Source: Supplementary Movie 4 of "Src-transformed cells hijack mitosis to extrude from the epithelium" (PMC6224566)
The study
The authors switch on the oncogene vSrc in scattered cells of the enveloping layer (EVL), the flat single-layered outer epithelium of the living early zebrafish embryo, and study what happens to these cells among their normal neighbours.

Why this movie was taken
It follows Anillin, a scaffold protein of the contractile ring used in cell division, in vSrc cells. Embryos carrying a tamoxifen-inducible, EVL-specific Gal4 were injected at the one-cell stage with dUAS:myr-Cherry-vSrc;Anillin-GFP, which drives both products in the same cells. Expression is mosaic, so cells without the construct are unlabelled. Red: myr-Cherry-vSrc (myr-Cherry is a membrane marker). Green: Anillin-GFP; in normal cells Anillin is known to be nuclear in interphase. Confocal imaging, single panel, merged colours. Tamoxifen was given at 50–70% epiboly and embryos were mounted about 2 h later, around tailbud stage (about 10 h post fertilization). Movies were taken over 4 h; the frame interval is not stated, and the time bar in the frames has no numbers. Whether the clip covers the full 4 h is unsure. Scale bar 25 µm.

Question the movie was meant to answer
Where is Anillin in a vSrc-expressing cell, and do its location and the cell's shape change over time?

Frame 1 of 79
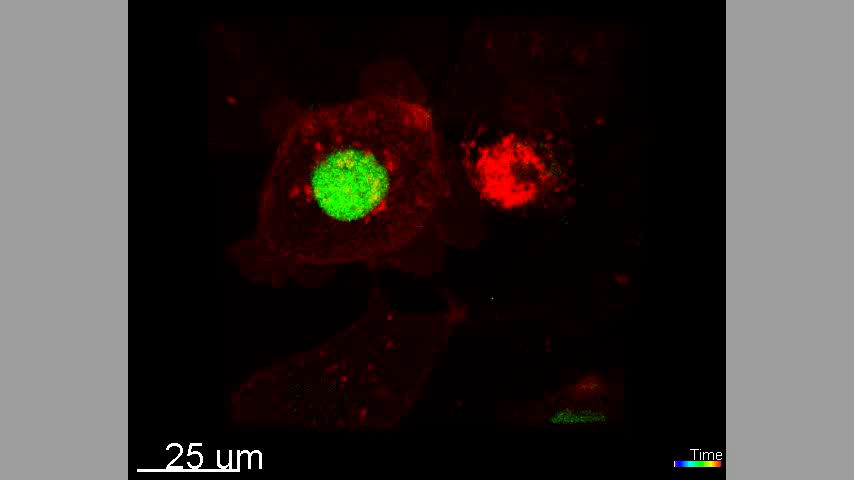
The zebrafish EVL is a one-cell-thick sheet whose flat cells are held together by junctions and cortical actomyosin, covering the embryo as a barrier. Here scattered cells make vSrc, a constitutively active tyrosine kinase that, in other systems, loosens adhesions and remodels actomyosin. Anillin binds actin, myosin II, RhoA and septins at the cell equator during division. In interphase, nuclear import normally keeps most of it away from the cortex, so its location tests whether vSrc engages division machinery to change cell shape.

At the start, the main vSrc cell looks like an interphase epithelial cell. It is broad and roughly polygonal, about 40 µm across, and Anillin-GFP fills a single round nucleus with no clear cortical pool. Myr-Cherry-vSrc marks its outline and puncta around the nucleus, probably endosomes or Golgi-derived vesicles. Faint lobes beyond the outline are probably thin protrusions spreading over or under neighbours.

Expression is graded rather than simply on or off: the cell below carries weak myr-Cherry and no obvious nuclear Anillin, cells on the far side and around the myr-Cherry clump carry a barely detectable membrane signal, and another Anillin-filled nucleus is just caught at the field's edge. Some neighbours may therefore make a little vSrc too. The intense clump next door, with almost no Anillin, could be internalised membrane or a dying cell; one frame cannot decide. Unlabelled neighbours presumably fill the remaining dark gaps.

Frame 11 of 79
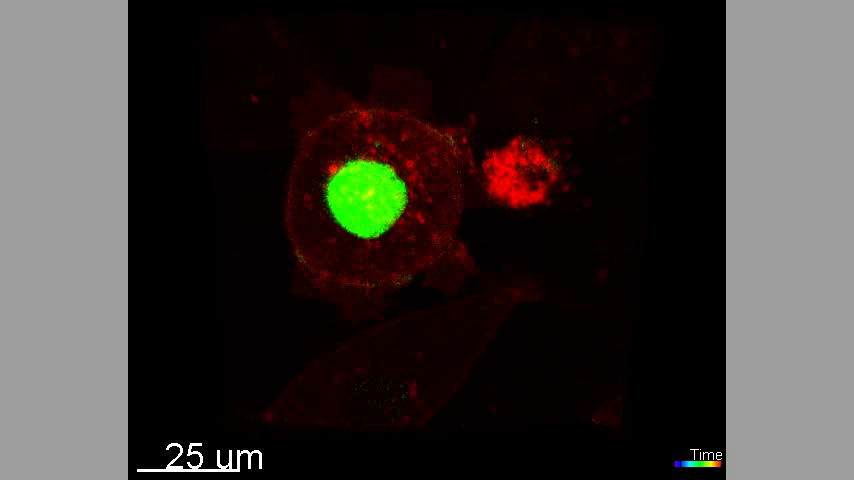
The vSrc cell is rounding up within the sheet while a little Anillin appears at its cortex. Its outline keeps its corners until late in the interval, then becomes nearly circular, about 43 µm across. Because its footprint hardly shrinks, this looks like straight junctional edges giving way to evenly distributed cortical tension, probably from actomyosin, rather than strong constriction.

Anillin-GFP specks show first at one corner, then in sparse patches around much of the rim, before and during the rounding. That order fits Anillin helping to organise the contractile cortex, but does not prove it. Most Anillin stays in the nucleus, where its signal rises, probably as the induced protein accumulates. The intact nucleus argues against mitotic rounding so far, though preparation for division remains possible.

The lobes outside the rim keep changing shape and position, supporting active protrusions. The cell below now shows faint Anillin, probably nuclear, while the neighbouring myr-Cherry clump persists without an Anillin-filled nucleus.

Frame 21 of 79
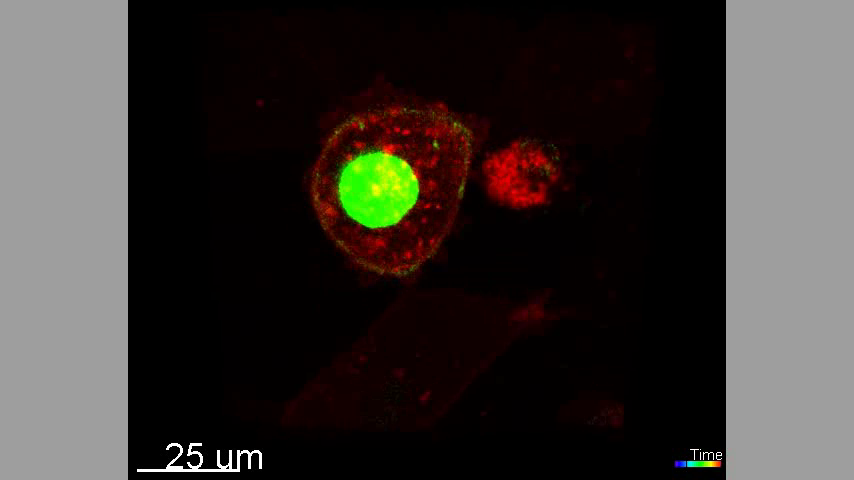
The vSrc cell is now contracting, and its cortex is gathering more Anillin. Its footprint shrinks by perhaps a fifth, to about 39 by 41 µm, while the nucleus keeps its size. The circular outline was only transient: the cell first draws into a teardrop, its point toward the weakly expressing cell below, then this tip pulls in and blunts late in the interval. Probably cortical tension was working against a remaining attachment at that corner, which then yielded, though a passing tug from neighbours could look similar.

Anillin-GFP grows from scattered specks into a patchy, nearly complete rim, often strongest at bends and corners. The nucleus stays intact and full of Anillin, so this cortical pool forms without nuclear envelope breakdown, further weakening mitotic rounding. Altered nuclear transport or new protein retained by active RhoA or actomyosin could supply it; rising expression may contribute.

The broad outer lobes give way to a shorter, ragged fringe, suggesting that spreading is giving way to contraction.

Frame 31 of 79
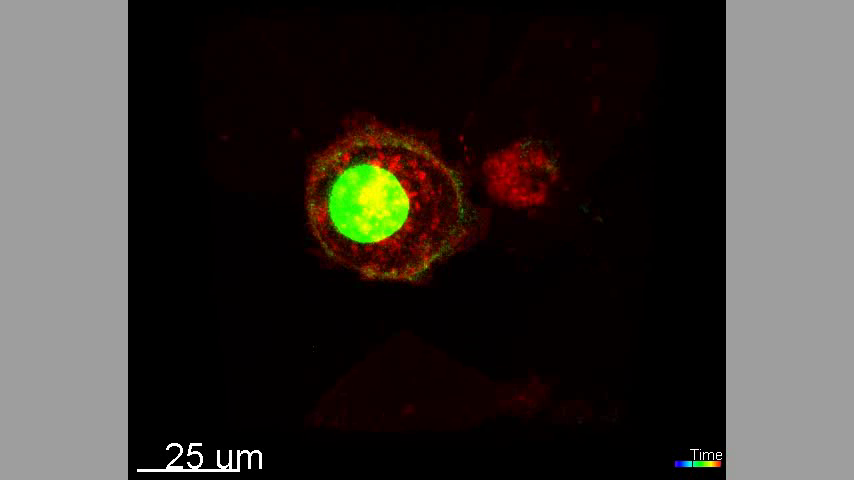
The vSrc cell keeps contracting, now by drawing in its corners, and its Anillin rim thickens. It first sharpens into a rough triangle with Anillin-GFP concentrated at the vertices. The point facing the weakly expressing cell then blunts and retracts, leaving a rounder outline of about 37 by 35 µm. So the earlier blunting was not a final release, as I had suggested: the cell pulled on this corner again. Vertices are where neighbours meet and junctional tension converges, so Anillin there probably marks concentrated actomyosin, though bunched membrane may contribute.

By the end, Anillin and myr-Cherry share a broader, patchy band. Cortex may be accumulating, or the side walls may be tilting as the cell grows taller; this view cannot separate them. The nucleus stays intact and about 20 µm wide, still arguing against mitosis.

The weakly expressing cell's edge moves away, widening the dark gap, presumably filled by unlabelled neighbours. Tissue movement could therefore contribute to the shape changes. Short protrusions persist around the rim.

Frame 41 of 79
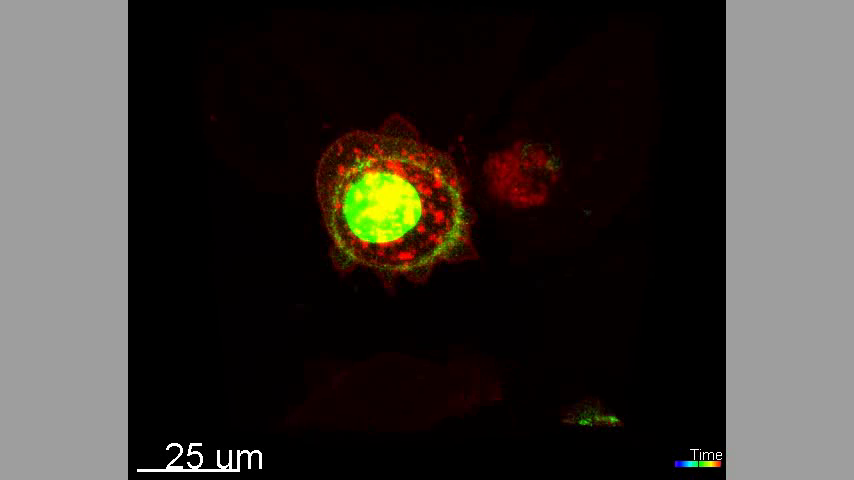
The vSrc cell is tightening an Anillin-rich ring that no longer coincides with its outer edge. The cell first stretches into a teardrop toward the myr-Cherry clump, with Anillin-GFP concentrated at the tip. This tip then retracts, and the ring rounds and shrinks to about 32 by 28 µm. Membrane marked by myr-Cherry extends beyond it, first as a broad bulge opposite the tip, then also as pointed protrusions around the rim.

This supports tilting walls over simple thickening of the band: Anillin probably marks the junctional belt, constricting while the cell body bulges above or below it. Such a change would suit early extrusion, but this view cannot show height or whether the cell is leaving. The points could be active protrusions or retraction fibres.

The nucleus remains bounded and Anillin-filled, so the ring tightens before any visible nuclear breakdown. Myr-Cherry puncta coarsen, perhaps through endocytosis or crowding. An Anillin-bright line appearing at the field's edge probably belongs to another expressing cell's cortex.

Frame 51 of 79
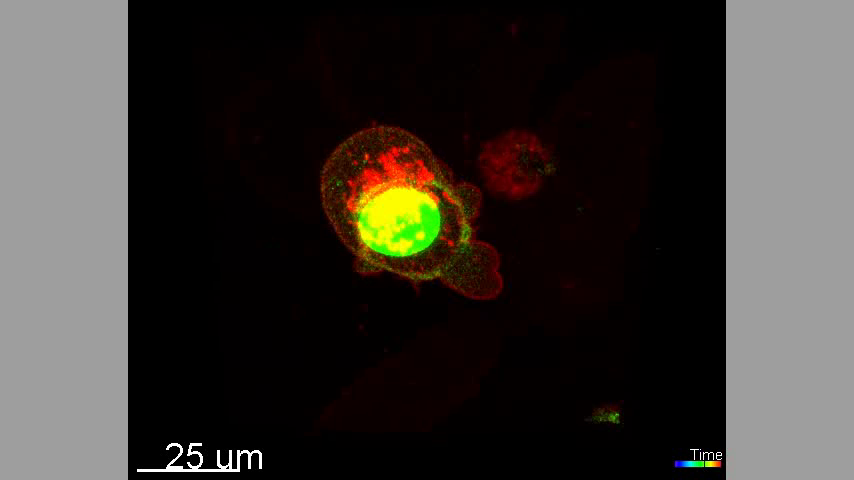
The vSrc cell is now squeezing its contents through a narrowing Anillin ring, separating a swollen body from the side where it was anchored. The ring tightens to about 27 by 24 µm, only a little wider than the nucleus. The smooth bulge grows opposite the myr-Cherry clump, and the myr-Cherry puncta leave their positions around the nucleus and gather on the bulge side. This strengthens the junctional-belt reading and fits early extrusion, although a tilting cell would exaggerate the offset and the view cannot show whether the bulge is apical or basal.

On the other side, a rounded lobe balloons out from the ring midway through the interval, persists and becomes two-lobed; a smaller one follows toward the clump. These are probably blebs, driven by contractile pressure, though broad lamellipodia are possible. Most pointed protrusions shrink.

The nucleus stays bounded and Anillin-rich, so ring tightening still proceeds without visible mitosis.

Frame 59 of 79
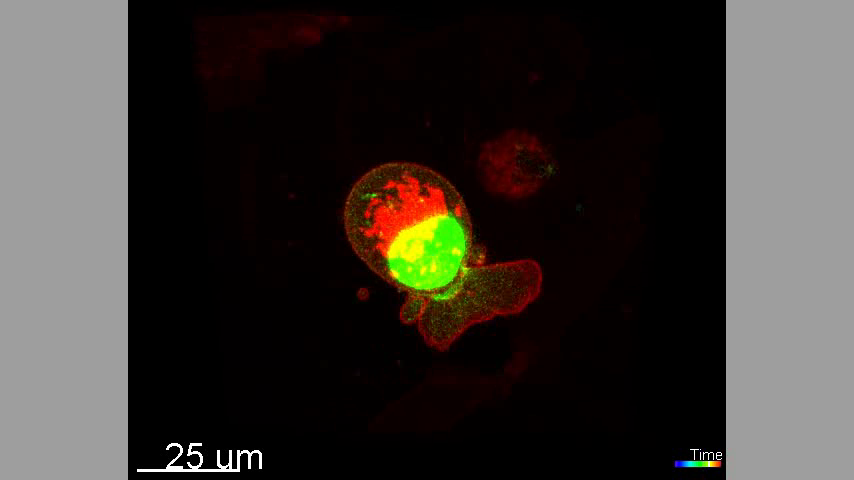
The vSrc cell has drawn its Anillin ring down to a small neck, leaving a compact oval body on one side and a spreading lobe on the other. Early in the interval the ring still encircles the nucleus, then it quickly collapses toward the lobe's base. By the end, Anillin-GFP is a bright arc roughly 10 µm wide there, although nuclear glare may hide part of the ring. This fits near-complete closure of the junctional belt and advancing extrusion, but height and detachment remain unseen.

The lobe expands toward the weakly expressing cell, then narrows and sends an arm sideways as the first arm retracts. Its breadth, persistence and turning now favour a lamellipodium-like protrusion over my earlier bleb reading, perhaps crawling beneath or over neighbours. Its edge is rich in myr-Cherry but not Anillin, so Anillin stays concentrated at the neck.

The nucleus remains intact, settled against the neck, with myr-Cherry vesicles crowded behind it. A small membrane sphere near the body may have pinched off.

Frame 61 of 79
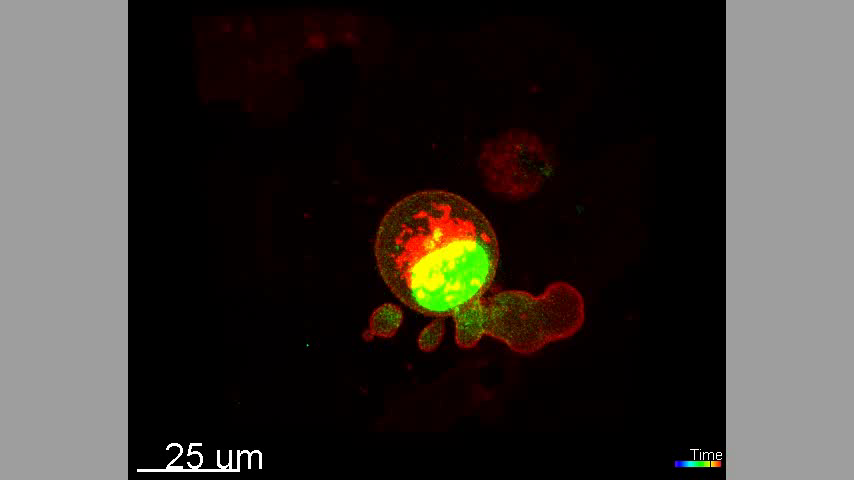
The vSrc cell rounds its main body into a sphere as the Anillin ring finishes narrowing into the neck, which suggests that the body is coming free of its lateral anchorage. Anillin-GFP first resolves into a small tilted loop, about 8 µm long. By the end the loop has loosened into a broader patch at the lobe's base, dimmer at its peak but still about five times stronger than in the far part of the lobe, so Anillin stays concentrated where the cell is pinched. The oval body becomes nearly circular, about 30 µm across, and shifts toward the lobe. Loss of the junctional pull would explain both changes, but the lobe still touches the body, so complete separation is unproven.

The lobe first advances with a broad front, then constricts into rounded segments. This beading revives bleb-like behaviour, so my lamellipodium reading was too firm; poor adhesion or local contraction could cause it.

Two Anillin-containing pieces now lie beside the body. A spindle-shaped one comes from the small finger beside the lobe's base and looks detached by the end. A rounder one, about 7 µm wide, newly appears farther along the body and may still be connected out of view. The nucleus remains bounded and Anillin-filled, still without visible mitosis.

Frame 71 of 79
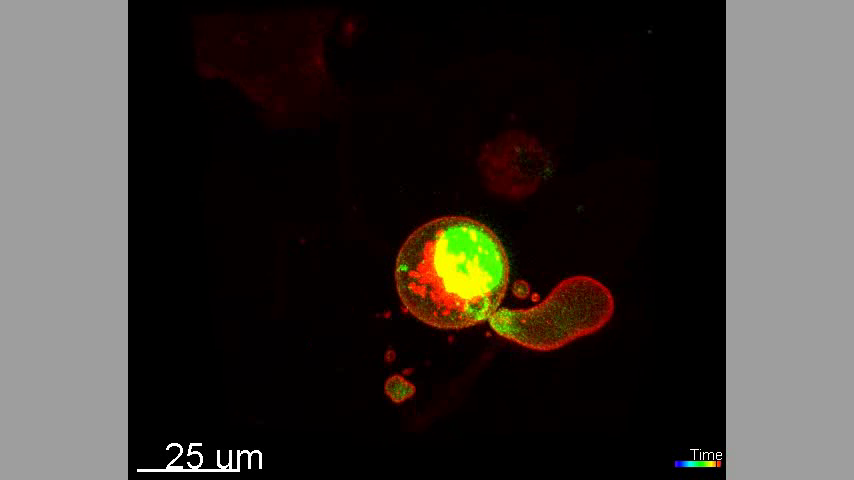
The vSrc cell now behaves like a rounded body that has lost its lateral anchorage but keeps one narrow tether to its lobe. The sphere shrinks slightly, from about 30 to 28 µm across. Its nucleus and myr-Cherry vesicles swing together through about 100 degrees, carrying the nucleus away from the neck. The neck itself shifts by only about 15 degrees around the body, so the contents turn relative to this surface landmark rather than the whole body rolling. Probably the cytoskeleton, or a flowing cortex, turns the nucleus once the flat shape no longer holds it. The myr-Cherry clump stays put, so this is not drift of the field.

Anillin-GFP tightens again at the pinch, as strands, then as a small hollow loop about 4–5 µm wide just inside the body and a bright cone at the lobe's base. The loop could be the closed-down ring seen obliquely, or Anillin around a vacuole. The lobe loses its beads, is briefly ragged, then smooths into a curved sausage about 30 µm long. It resembles a large stable bleb, with Anillin toward its base and myr-Cherry around its rim.

The spindle-shaped piece travels well clear of the body and rounds up, so it was shed. The rounder piece instead slides against the body's edge and is lost from view. Tiny myr-Cherry spheres also collect nearby, suggesting further membrane shedding. The nucleus stays bounded and Anillin-filled.

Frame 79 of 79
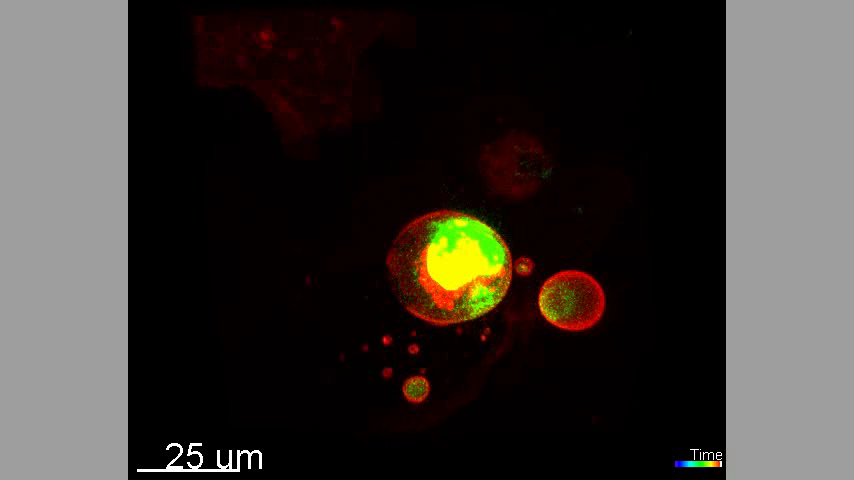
The vSrc cell pinches its lobe off completely, producing an anucleate fragment through something like cytokinesis without nuclear division. The neck first stretches and thins while the lobe becomes a teardrop. Anillin-GFP lines the neck and gathers in the body at its base. Late in the interval only a fine thread remains, and by the end no link is visible. The lobe then rounds into a sphere about 16 µm across, as expected once the tether's pull is lost, with Anillin strongest on the side facing the body. Anillin probably helps contract the neck, but pulling on the thread could also break it. Until the thread breaks, the nucleus and vesicles keep turning by roughly another 40 degrees, so the nucleus lies far from the neck and is not drawn into the fragment.

The body abruptly widens to about 30 by 28 µm. Its Anillin is polarised toward the former neck, while the opposite side bulges with an Anillin-poor rim, probably because the cortex is weaker there.

The nucleus remains Anillin-filled to the end, so Anillin joined the cortex, ring and neck without visible mitosis. The rounding and loss of lateral anchorage fit extrusion. This view cannot show height, but a side-view movie from the same study shows another vSrc cell splitting this way: a large body above the EVL and a lobe severed beneath it. By analogy the fragment here is probably the basal part.

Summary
The EVL is a flat epithelium held together by junctions and contractile actomyosin. Here a vSrc cell turns that contractility on itself without visibly entering mitosis. The frame interval is unknown: 4 h would give about 3 min per frame, but a companion vSrc movie with a clock runs at 69 s per frame for just over 3 h.

At frame 1 the cell is spread and polygonal, with Anillin nuclear. By frames 11–21 it rounds while Anillin appears as specks, then a patchy rim. Through frame 41 it draws in its corners and the Anillin ring shrinks to about 30 µm, separating from the outer membrane. By frame 51 the ring barely exceeds the nucleus and the body bulges to one side, so the ring probably marks the tightening junctional belt. Around frames 59–61 it closes to a small neck and the body becomes spherical. The contents then rotate (frames 62–78), and the tethered lobe pinches off as an anucleate sphere (by frame 79). Height, junctions and forces are not seen. The study's side-view movie of another vSrc cell shows a large body above the sheet and a lobe severed beneath it, so this is probably an apicobasal split.

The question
In this vSrc cell Anillin is nuclear at first (frame 1), then also cortical (clear at frame 21), then concentrated in a narrowing ring (frames 41–51) and at the neck (frames 59–71). A faint cytoplasmic pool builds up gradually. It ends in the nucleus, beside the former neck and in the fragments (frame 79). The cell goes from flat polygon to sphere as this happens. The study's control movie without vSrc sharpens the contrast: Anillin-GFP stays nuclear with almost none at the interphase cortex, then spreads through the cell within one frame at mitosis and forms an equatorial ring. Here the nucleus never empties in that way. Overexpressed Anillin-GFP alone therefore does not make this ring, although the control nuclei are dimmer. The answer is clear for location and shape in one cell and partial for cause: specks precede rounding, but Anillin was not removed. In human fibrosarcoma cells, active RhoA lowers the nuclear level of Anillin in interphase (PMC12404997), one possible route here. Saturated nuclear signal would hide a modest loss.

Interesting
First, the cell sheds an anucleate lobe through an Anillin-lined neck (frames 71–79), alongside smaller fragments. This could be cytokinesis-like abscission, mechanical tearing or apoptotic fragmentation. In zebrafish epidermis, KRas-transformed cells also sever a part of themselves with an actin ring, but the apical part, as they leave basally (PMC8664939). I am confident of the separation, not of its mechanism. Test with RhoA and myosin reporters, a live caspase sensor, and local Anillin or myosin inhibition.

Second, the nucleus and myr-Cherry vesicles swing together by roughly 140 degrees after the ring closes (frames 62–78), while the neck stays nearly in place. The contents therefore turn relative to the tether rather than the body rolling as a whole. Cytoskeletal forces or cortical flow could do this; surface beads plus a centrosome marker in 3D would separate them.

Third, the weakly expressing cell does not round up as the bright cell contracts. It stays spread until about frame 51, then its visible part narrows to a thin strip by frames 67–79, with some of it outside the field. Rounding may need a threshold dose of vSrc, while the narrowing could be stretching, tissue movement or loss from view. This is a guess from one pair of cells. Test by tracking many whole cells, relating vSrc level to rounding time.

